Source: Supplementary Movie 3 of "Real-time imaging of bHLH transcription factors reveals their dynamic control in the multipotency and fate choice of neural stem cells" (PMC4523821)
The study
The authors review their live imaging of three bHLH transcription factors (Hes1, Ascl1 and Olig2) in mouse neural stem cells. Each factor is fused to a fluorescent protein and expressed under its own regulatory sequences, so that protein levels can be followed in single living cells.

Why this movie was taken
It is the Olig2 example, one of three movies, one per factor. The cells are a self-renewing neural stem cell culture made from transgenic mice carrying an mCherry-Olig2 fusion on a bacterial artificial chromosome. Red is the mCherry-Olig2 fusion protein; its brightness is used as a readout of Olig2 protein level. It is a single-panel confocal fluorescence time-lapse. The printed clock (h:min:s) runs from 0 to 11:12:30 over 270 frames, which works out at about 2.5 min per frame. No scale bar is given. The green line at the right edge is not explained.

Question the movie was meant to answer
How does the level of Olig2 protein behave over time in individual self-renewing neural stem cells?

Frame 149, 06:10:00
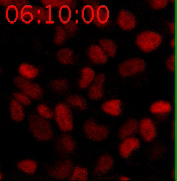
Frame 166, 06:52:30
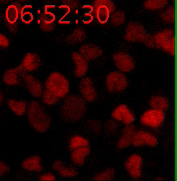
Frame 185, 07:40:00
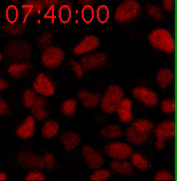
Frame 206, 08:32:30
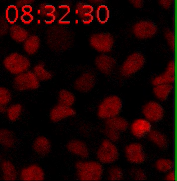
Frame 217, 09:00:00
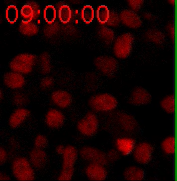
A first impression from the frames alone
An outlier Olig2-high cell repeatedly drops out of view and returns at full brightness. Seen: late in the movie one compact nucleus is far brighter than the rest. It is bright at 6:22, smaller and dimmer at 6:42, very bright at 6:52-7:02, reduced at 7:40, bright at 8:00-8:32, a dim crescent at 8:57:30, very bright again at 9:00, nearly gone at 9:35, and bright at 9:55. At 7:40 a brighter wedge lies inside a larger dim nucleus at that place, as expected if the bright cell is sliding under or over it. Established: mCherry matures too slowly for a dim-to-brightest jump in 2.5 min. Inference: this is probably one cell bobbing in depth, perhaps sitting loosely on the layer or shuttling its nucleus vertically. Its high level and small nucleus could mark lineage commitment, condensation before death, or a cell less bleached because it spent time outside the scanned field. Identity across the gaps is not certain.

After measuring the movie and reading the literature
Bright nucleus slips out of focus, repeatedly returns
One unusually Olig2-bright stem-cell nucleus seems to fade and flare within minutes, most probably because it slides out of the thin imaged slice among its neighbours and comes back, not because its protein level changes that fast.

The decisive test, imaging in depth with a constant nuclear marker, cannot be run on this movie. What follows is an inference from one cell.

Neural stem cells in this culture are crowded and their nuclei overlap, while the movie appears to show one optical slice. A compact bright nucleus comes in beside the right edge at about frame 136. It then dims and returns four times (frames 157-162, 181-187, 207-216, and about 221-236) and is lost for good at 251. Some steps are very fast: 183 to 92 and 111 to 222 each take 2.5 minutes. The field does not change with it: its foreground median moves at most 4.5 between frames. It is not uniquely bright: another nucleus reached 197 at frame 119.

The best explanation is movement through the imaging plane. If protein fell evenly, the area above a fixed fraction of the nucleus's own brightness should not change. It shrank in 5 of 5 exits and regrew in 3 of 4 returns; the other was blurred by an overlapping nucleus. The core remained bright while the area first shrank in 3 of 5 exits. In the other two, core and area fell together over 8-10 frames, so some real dimming there is not excluded. In the first dip a dimmer nucleus slides over its place; in the second it returns as a wedge overlapping a large dim one. After the final loss its place is empty, so displacement by neighbours is not a general account.

A doubling in 2.5 minutes is too quick for new mCherry (established knowledge). Mitosis looks different: one dividing neighbour became a wide disc of half the brightness. Protection from bleaching is not supported, though the test is weak.

Identity is probable. Two separate peaks above 185 never coexist after frame 99, but frames 212-215 and 232-233 rest on dim blobs. Active shuttling, commitment and death are untested.

Repetition could not be shown: my automatic census missed the bright cell itself and counts neither way.

The source paper, with all three figures viewed, reports 5-8 h Olig2 oscillation; neither the passages read nor Fig 2C shows this behaviour. The nearest paper opened, PMC11190438, normalises a related reporter to a nuclear marker and notes depth-related variability. Nothing biological is left as new. The lesson is a caution: in a single-slice movie, a rapid intensity drop can be a focal-plane loss.

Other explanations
1. Fast true Olig2 pulses: about 3% as the main cause. mCherry maturation is slower than 2.5 min (established knowledge); uniform dimming predicts unchanged relative area, which failed in 5 of 5 exits. A slower real fall within exits 4 and 5 is not excluded.
2. Several bright cells visiting in turn: about 12% for at least one of the four gaps (still depth motion). Against: no separate peaks above 185 together after frame 99. For: two weak links, a displacement near the 95th percentile, and a different bright nucleus at 113-121.
3. Mitosis: about 3%. One dividing neighbour used as positive control became a wide pale disc at 218->219 (median 66->34, area 360->474 px); the bright nucleus shrinks in 5 of 5 exits and no daughter pair is seen.
4. Stage or focus drift, exposure, repeated frames: about 1%.
5. Brightness (a separate question) from escaping bleaching outside the scanned field: about 5%. Border nuclei are not consistently brighter than central ones (frames 151-165: medians 68 and 71, p95 133 and 133), but in frames 136-150 border p95 was higher (149 v 128), partly this cell itself, and the movie may be a crop, so the test is weak.
6. Death or lineage commitment: cannot be tested. No fragments seen; final loss at 251 is unexplained. Small size may just be a tip section.

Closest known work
Nearest opened: PMC11190438 (opened, passages): zebrafish Her6:Venus tracked in 4D and divided by H2B-mKeima to correct technical problems, noting z-depth-related signal variability. Same: depth-related imaging artefacts in a single-cell bHLH reporter, with the standard remedy. Differs: embryo, whole-volume imaging, Her6. PMC7538155 (opened, passages): crowding-driven, stochastic nuclear movement in zebrafish retina; same kind of possible mechanism, different tissue. PMC4523821 (opened): same movie, Olig2 heterogeneity and oscillation, no depth exits. PMC4309187 and PMC5943362: abstracts only, not opened (nuclear migration and crowding; whole-field focus loss). Left as new: only a worked example, in one cell of this movie, of focal-plane loss imitating Olig2 change.

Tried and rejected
Automatic census of exit-return events: failed its own positive control, not used. Border-versus-centre bleaching: no consistent difference, weak test. Focus, exposure and duplicate-frame tests: negative. Two-cell coexistence: none above 185. Mitosis comparison: wrong shape. Site occupancy: raised in 4 of 4 dips but confounded by local density, and contrary at the final loss. Four-frame ratios: 9 drops and 5 rises in Olig2 tracks, including tracker hops, so not counted. My first wording, that the core stays bright before every loss, was too wide: it holds in 3 of 5 exits.

